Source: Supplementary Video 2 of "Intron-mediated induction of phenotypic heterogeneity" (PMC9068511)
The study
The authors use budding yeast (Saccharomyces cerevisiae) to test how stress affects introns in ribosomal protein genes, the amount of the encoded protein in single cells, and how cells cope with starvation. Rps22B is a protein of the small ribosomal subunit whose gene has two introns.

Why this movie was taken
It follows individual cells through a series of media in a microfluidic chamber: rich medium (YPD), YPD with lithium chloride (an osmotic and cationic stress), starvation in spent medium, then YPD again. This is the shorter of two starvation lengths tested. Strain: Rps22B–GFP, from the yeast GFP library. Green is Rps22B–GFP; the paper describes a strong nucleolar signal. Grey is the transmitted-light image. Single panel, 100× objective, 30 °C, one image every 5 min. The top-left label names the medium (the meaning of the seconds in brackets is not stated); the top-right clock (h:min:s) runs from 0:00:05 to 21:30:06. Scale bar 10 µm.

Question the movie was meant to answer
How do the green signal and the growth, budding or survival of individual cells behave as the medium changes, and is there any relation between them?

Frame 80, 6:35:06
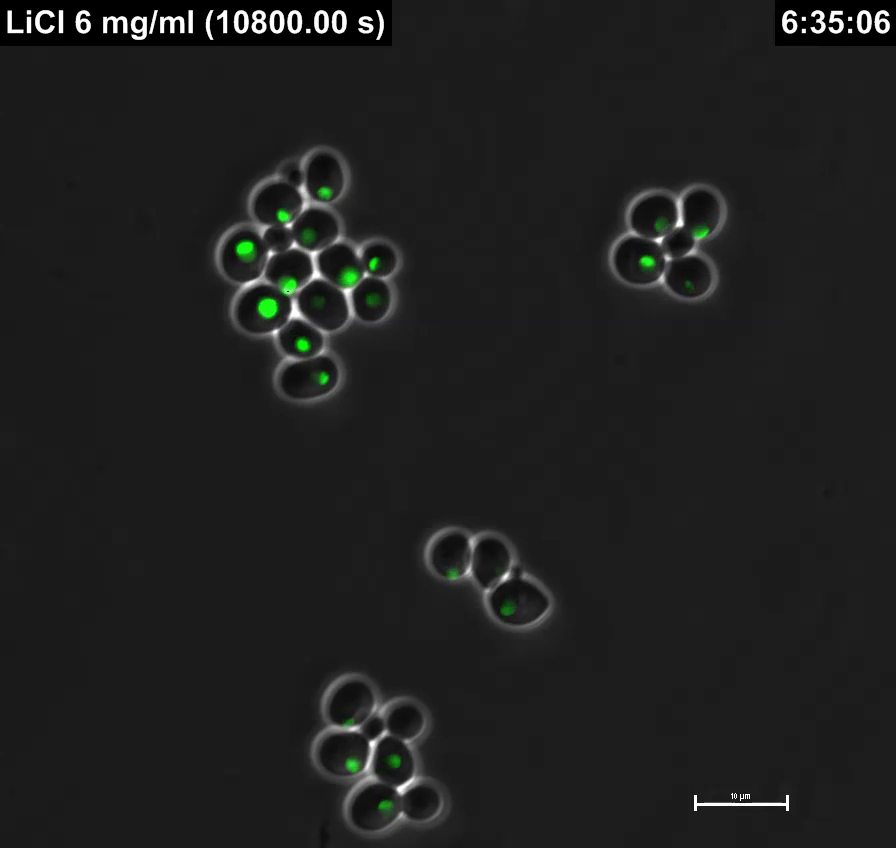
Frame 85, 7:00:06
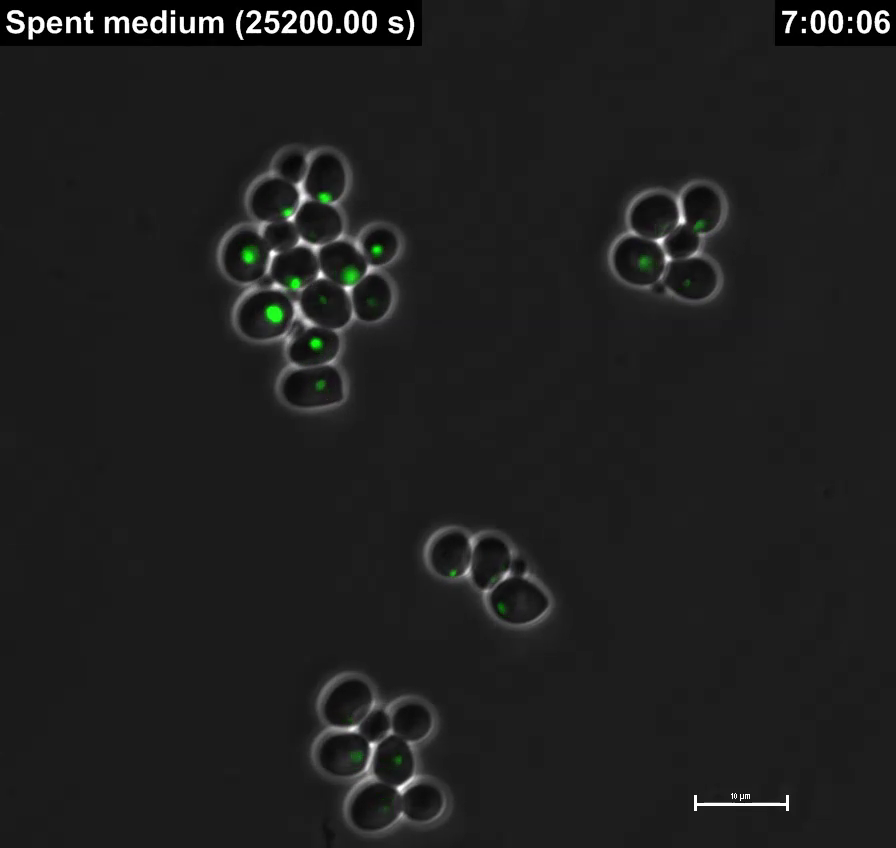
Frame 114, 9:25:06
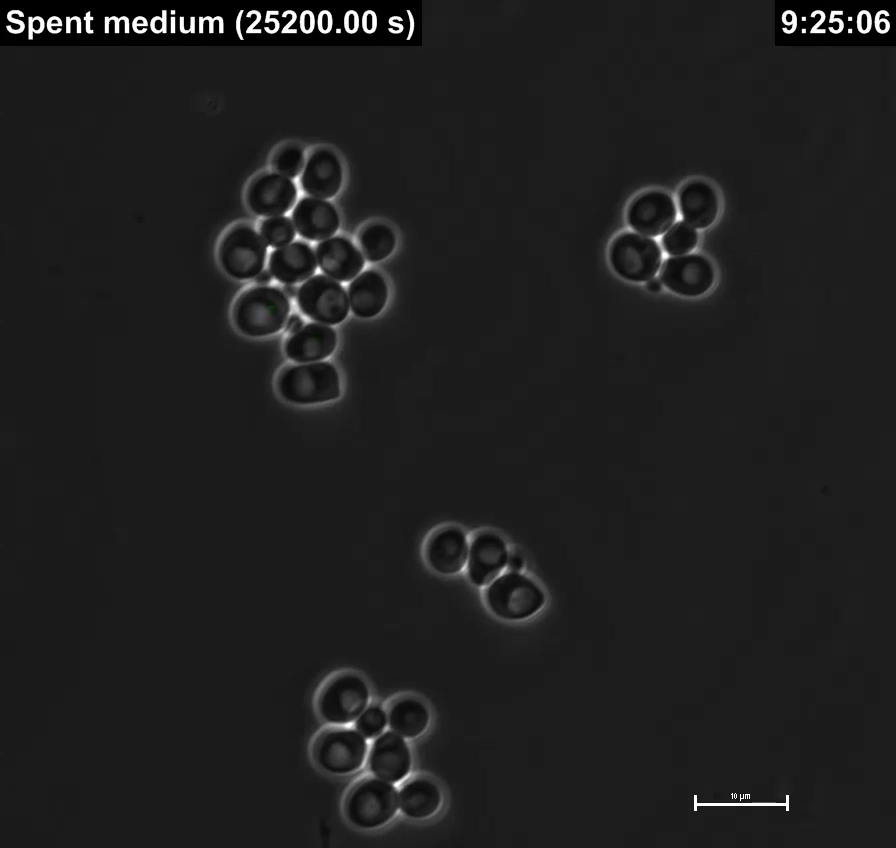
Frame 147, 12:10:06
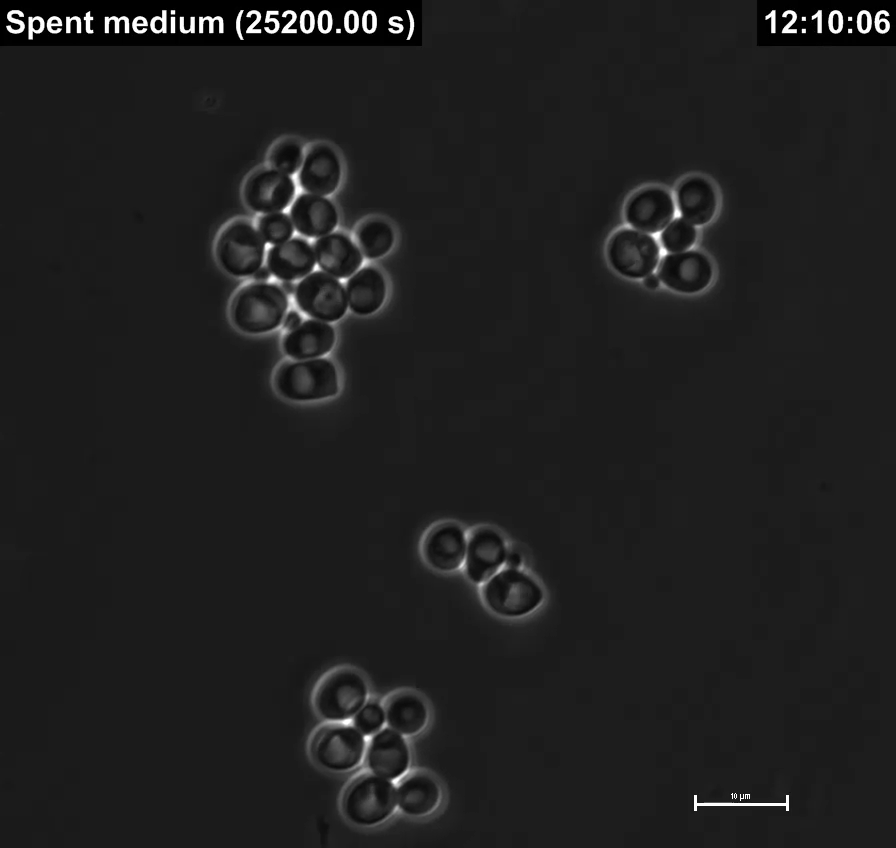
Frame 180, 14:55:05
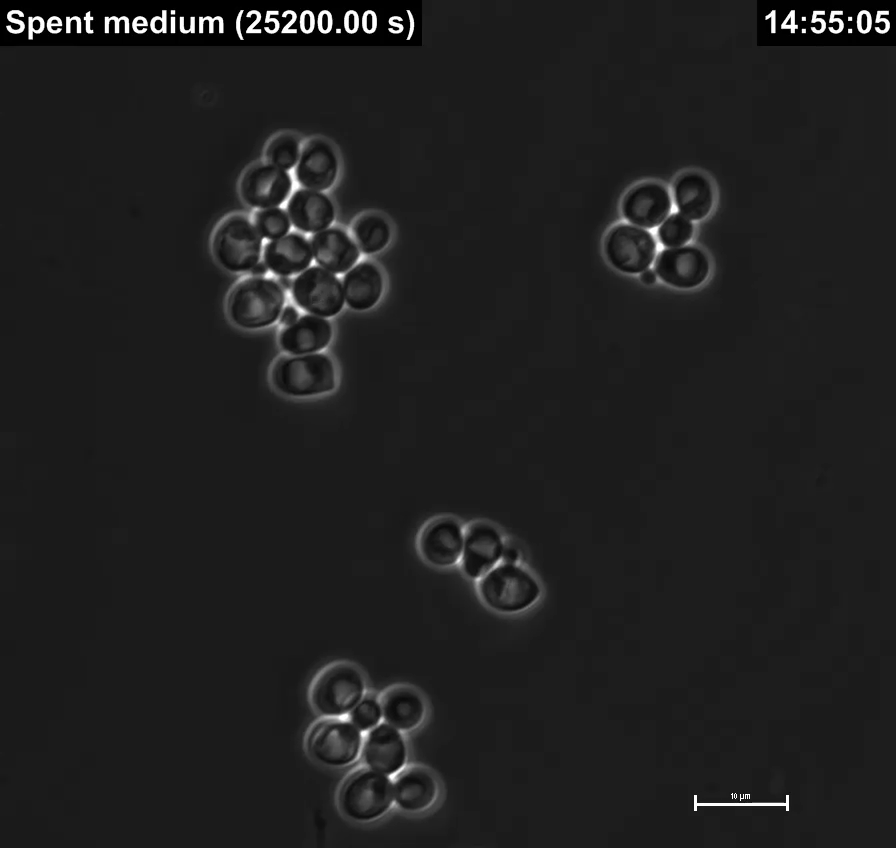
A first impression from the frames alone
The mother–daughter pair that loses Rps22B–GFP last in starvation regains it first, after hours of darkness. Seen: these two cells keep signal longest in spent medium, are dark by 10:25, and refill at about 15:45 (daughter) and 16:05 (mother) while most neighbours stay dark. The daughter was budded and received its nucleolus in lithium. The less bright daughter recovers before the brighter mother, so recovery order is not simply the order of earlier brightness. Inference: the pair may share a memory of its pre-starvation state, such as residual protein, spliced or stored RPS22B RNA, energy stores or rDNA activity.

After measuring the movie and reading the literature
Two yeast cells fade last, re-light first
In one movie, 2 of 24 yeast cells, a mother and her newest daughter, kept their green nucleolar spot longest in starvation and showed it first after refeeding, but across all the cells slow fading did not predict early return once starting brightness was allowed for.

First, the test that went against the idea. If persistence carried a memory, cells that keep their spot longer should regain it earlier than equally bright cells. Across 24 cells, persistence adds nothing once brightness at the switch is allowed for (partial rho 0.09 to -0.02 at four thresholds; wrong sign without the pair). Tests of stored RNA, residual protein, energy or rDNA state cannot be run on this movie.

What is seen is real but small: 2 of 24 cells. In spent medium the nucleolar spot fades everywhere. A large mother and her newest daughter are the only two cells still showing it after frame 101. After YPD returns, the daughter's spot reappears at 15:45 and the mother's at 16:05, over an hour before the next clear cell. Only 5 of 24 cells return by the end at thresholds of 500 or more.

Two corrections. 'Dark by 10:25' is a keyframe reset; faint green is frozen between refreshes every 25 frames. Green is clipped low and near-saturated high, so dark means below the display floor. The mother does fade slowly for her brightness, keeping 47% over 35 minutes; the daughter's 30% is close to two ordinary neighbours (calculated).

Brightness before starvation goes with earlier return (rho -0.44 to -0.52), but this rests largely on the pair: without it P is 0.09-0.30. Several bright cells never clearly return. The same mother's probable earlier daughter, also born in lithium, loses its spot early and stays dark to the end while budding. So the nearest relative does not share the behaviour. One other dark cell grew by 38% in area; within this field, visible green and regrowth are not tightly linked.

No other movie repeats it, 0 of 3. Video 1 hardly regains green. Crude measurements in the two PBS movies give no relation (27 spots) or the opposite sign (33 spots); lysis, baseline subtraction and unchecked tracking weaken these.

The source paper holds the main point: the signal vanishes, re-emerges in cells that restart, and high cells bud more after short starvation. Fig. 3d,e prints this field with arrows on these two cells. It does not report fade order against return order, or kinship. Lineage-shared states around nutrient change are known in yeast from other systems.

My reading: bright, high-Rps22B cells seen through a threshold, with selection after viewing. What remains is one striking pair, not evidence of memory.

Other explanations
1. Display or keyframe artefact alone: explains the exact 'dark' time and part of the fade order, not the return of a few cells (more than 20,000 units in M and D2 at frame 205, 0-96 in all others). About 10%.
2. Memory shared by mother and daughter beyond starting level: for, M fades slowly for its brightness and both lead. Against, persistence adds nothing after brightness (partial rho 0.09 to -0.02; without the pair +0.18 to +0.25, the wrong sign). D1, most likely M's earlier LiCl daughter, loses its spot by about frame 92 and has no green (maximum 2 counts) in frames 222-259 while budding. About 8%.
3. Position: the two touch each other at the cluster edge, but D1 at the tip and the isolated clusters do not lead. About 5%, not tested formally.
4. Chance or selection after viewing: any two given cells of 24 being top two in both rankings is 1/276 (1/66 within the cluster), but they are kin and were chosen because they stood out. About 7%.
Bleaching cannot explain cell-specific return.

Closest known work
PMC9068511 (opened; the source and nearest): same two cells arrowed, same loss and re-emergence, high cells bud more. Left as new: only the order (last to fade, first to return) in one pair.
PMC8594939 (opened, searched passages): respiration defect inherited in yeast lineages at nutrient exhaustion (inheritance index 0.52); different signal, no refeeding order.
PMC13622002 (opened, searched passages; preprint): lineage-shared recoverer and arrestor states before a carbon shift; different circuit.
PMC7732827 (opened, searched passages): RPS22B autoregulation through its 5' UTR intron; no starvation memory.
PMC6211830 and PMC9589428 (abstracts only): history-dependent lag passed to daughters. Bagamery 2020: not opened, cited by others.

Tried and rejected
Against my reading or the finding: an earlier ranking said four of the five brightest cells return first; it leaned on C2's 48-96-unit frozen trace and is withdrawn. The stronger correlations of a check (rho -0.55; -0.73 in the main cluster) used that trace too and are replaced by a check. Signal left (s92/s85) against return: rho -0.31, P=0.25, n=15. Partial rho for persistence about 0. D1's apparent recovery was a neighbour's spot, confirmed dark in a check. Frames 100 and 125 as fade times rejected as keyframes. Watershed areas failed for many cells; used only for a4, 2,276 to 3,148 px between frames 205 and 240. Not run: intron RNA FISH, hundreds of tracked cells, a formal position test, full pedigree; the data do not allow them.

